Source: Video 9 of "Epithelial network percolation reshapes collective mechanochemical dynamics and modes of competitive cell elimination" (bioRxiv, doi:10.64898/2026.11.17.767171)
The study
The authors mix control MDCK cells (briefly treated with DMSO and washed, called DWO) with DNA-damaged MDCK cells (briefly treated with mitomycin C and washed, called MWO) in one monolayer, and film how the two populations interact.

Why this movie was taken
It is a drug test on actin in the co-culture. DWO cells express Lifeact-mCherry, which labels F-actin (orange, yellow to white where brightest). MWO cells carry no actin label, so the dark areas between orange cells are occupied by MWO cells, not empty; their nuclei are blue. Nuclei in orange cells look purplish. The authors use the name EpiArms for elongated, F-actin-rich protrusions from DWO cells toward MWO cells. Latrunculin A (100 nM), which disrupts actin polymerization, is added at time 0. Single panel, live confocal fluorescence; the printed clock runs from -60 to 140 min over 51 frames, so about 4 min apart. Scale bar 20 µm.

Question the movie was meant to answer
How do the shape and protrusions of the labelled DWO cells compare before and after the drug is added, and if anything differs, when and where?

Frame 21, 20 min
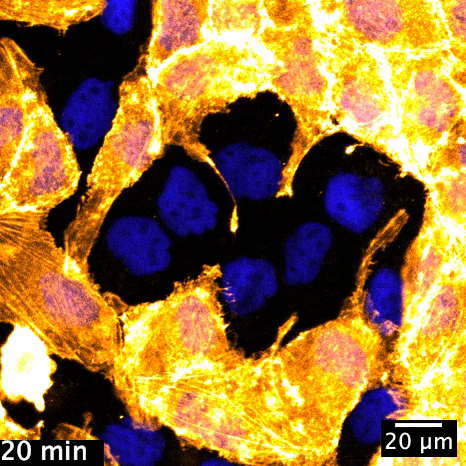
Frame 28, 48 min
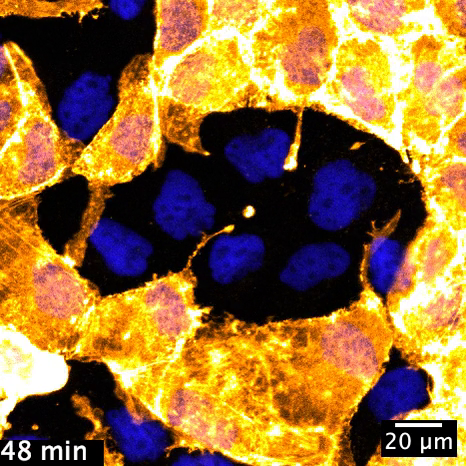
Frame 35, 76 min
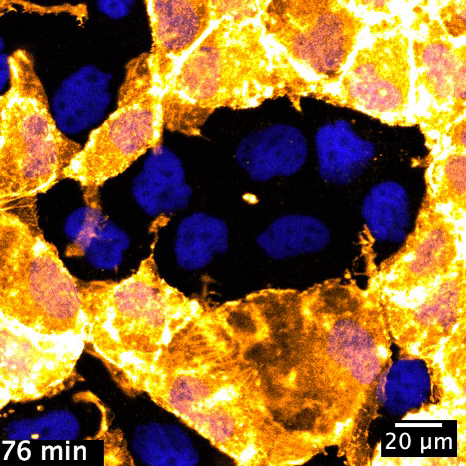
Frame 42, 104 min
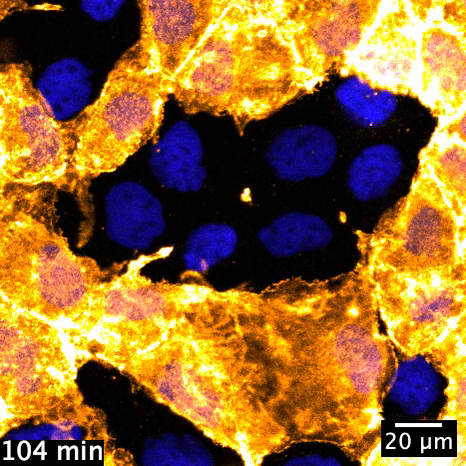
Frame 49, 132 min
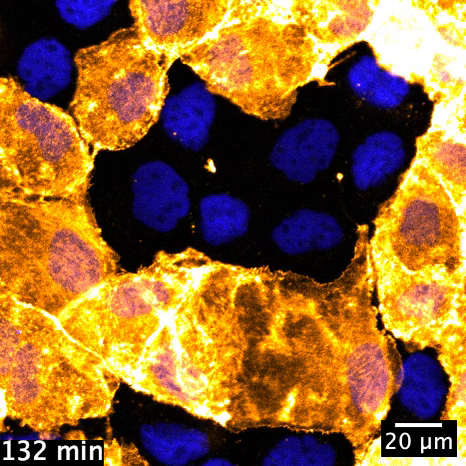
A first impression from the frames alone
Severed DWO arm tips persist as compact Lifeact-rich bodies despite latrunculin. Seen: the long arm's bulb is cut off by 24 min and the third arm's knob by about 96 min. Both stay bright, compact and among MWO nuclei to 140 min, while stress fibres and arms elsewhere fade. Established: latrunculin depletes filaments that turn over, and an isolated fragment cannot be resupplied by its parent cell. Inference: the fragments may be sealed cytoplasts with stable or capped F-actin, or pieces taken up by MWO cells. Transfer of DWO material into damaged neighbours would be a new consequence of arm failure. The bright signal could also be Lifeact-mCherry trapped in a condensed or internalised body that is no longer filamentous.

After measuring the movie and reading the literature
Bright actin-marker bodies remain after arm collapse
In one movie of one field, after an actin-blocking drug was added, one of four followed arm tips of normal cells clearly broke off and a second possibly did, leaving bright blobs among the damaged cells until filming ended; whether the drug causes this, whether the blobs hold intact actin filaments and whether damaged cells take them up are all untested.

What could not be tested comes first. No image here shows whether the bodies lie inside MWO cells, whether their signal is filamentous actin, or whether latrunculin causes their release. There is one latrunculin movie and one field.

Normal (DWO) MDCK cells send long actin-rich arms among DNA-damaged (MWO) neighbours, and the paper reports that 100 nM latrunculin A makes them retract. The first reader saw two arm tips left behind as bright bodies and suggested stable actin or transfer into MWO cells.

Of four knobbed or threaded arm tips followed after drug, one clearly released a body. It arises from a bridge between two DWO cells: a bright node appears at 4-8 min, the lower end lets go by 16 min, and the thread to the upper cell breaks between 20 and 24 min. The body is found in all 30 later frames, changes shape, drifts, and loses 11% of its display signal. A second tip, of the lower-right arm, looks detached by 96 min. It shrinks from 72 to 46 pixels and loses 28% of its signal, and with the display brightened a faint thread seems to reach its parent until about 132 min; a path test was not decisive. A third threaded knob vanished as a compact object by 56 min, and a fourth was retracted. Persistence is not the rule.

Special actin stability is not supported. The DWO area as a whole loses about 14% of its display signal, much like the first body. Trapped Lifeact-mCherry would look the same, although the second body's larger loss does not fit simple trapping, and saturation makes all these numbers coarse.

Uptake is not supported either. The first body does not travel with its three nearest nuclei, a weak test. The paper's sections show arms beneath and between MWO cells, so a stranded piece may simply sit there.

The drug's role is open. A compact body is present before drug in the MEK-inhibitor movie, but its origin is unseen. At least two arms there retract without leaving one, and no release was seen in the pre-drug frames viewed here; both speak for a drug effect.

Figure 5F "After" shows both bodies, unmarked; the passages read do not discuss them, and Figures 5G and S5A plot length only. The nearest known bodies are migrasomes, left on retraction fibres.

Best reading: mechanical pinch-off of a collapsing arm, seen clearly once.

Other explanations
(1) Latrunculin-resistant or capped F-actin in the body, about 0.25. For: stays bright for about 2 h. Against: DWO cells as a whole keep a similar fraction of signal, so it is not unusually persistent; not tested by phalloidin.
(2) Uptake by an MWO cell (trogocytosis / non-professional phagocytosis), about 0.15. For: body lies among MWO nuclei and moves. Against: body 1 did not travel with its three nearest nuclei (4-step displacement cosine 0.22, 0.33, 0.04), but it kept a fairly constant distance from one of them (nucleus 7: 55 to 57 px, sd 7.9) and a nucleus is a poor proxy for a cell. EpiArms run under and between MWO cells (Fig. 5C), so outside is equally allowed.
(3) Body 2 still tethered, about 0.5. For: visible thread to about 132 min. Against: path test at noise level except frame 43.
(4) Passing debris or an unrelated cell: under 0.05 for origin, because both bodies are followed continuously from an arm. Floating above the layer later is not excluded.
(5) Drug-caused release, about 0.4. For: both releases follow drug; none seen in the pre-drug frames viewed; at least two arms in Video 10 retract without a body. Against: a similar body exists before drug in Video 10, of unseen origin. Open.

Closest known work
Nearest, opened (passages): PMC11473597, migrasome review: ~2 um (0.5-3 um) vesicles form over hours at tips or junctions of retraction fibres and detach as cells move on. Same: a body left at the end or junction of a retracting thread. Differs: bodies here are larger, form in minutes, after latrunculin, in a monolayer; contents unknown. What is left as new is only the setting: one clear and one possible release from EpiArms.
Also opened (passages): PMC10585809, macrophage filopodial tip vesicles 0.5-1.5 um shed from tips on 80-120 nm tubes: same tip bulb on a thin tube; differs in cell type, size and no actin drug. PMC6695441, non-professional phagocytosis in 21 normal cell lines: shows ordinary tissue cells can engulf; whole cells, not arm pieces.
Not opened, abstract only: PMC8448080 and PMC11257967 (protrusions as vesicle sources); PMC9632905 (engulfment by therapy-induced senescent tumour cells); PMC7956485 (trogocytosis between non-immune cells). Nothing on pinch-off of EpiArms or latrunculin-resistant bodies of this kind was found in the searches made.

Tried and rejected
Nucleus co-motion as a test of uptake: no lock to the nearest nuclei, but high cosines with far nuclei (0.74 for one 187 px away) show shared sheet flow, so the test is weak. Minimum-cost path test for tethers: null paths are often brighter because they catch stray DWO signal; it exceeded its null only at frame 43 for body 2 and, for body 1, at frame 22 and marginally frame 46, so it is not used either way. Body against mean DWO brightness: saturated display colours, coarse only. First reader's "third arm" for body 2: I traced it to the lower-right arm. My first draft said a drug is probably not required; withdrawn, because the body in Video 10 has no seen origin.

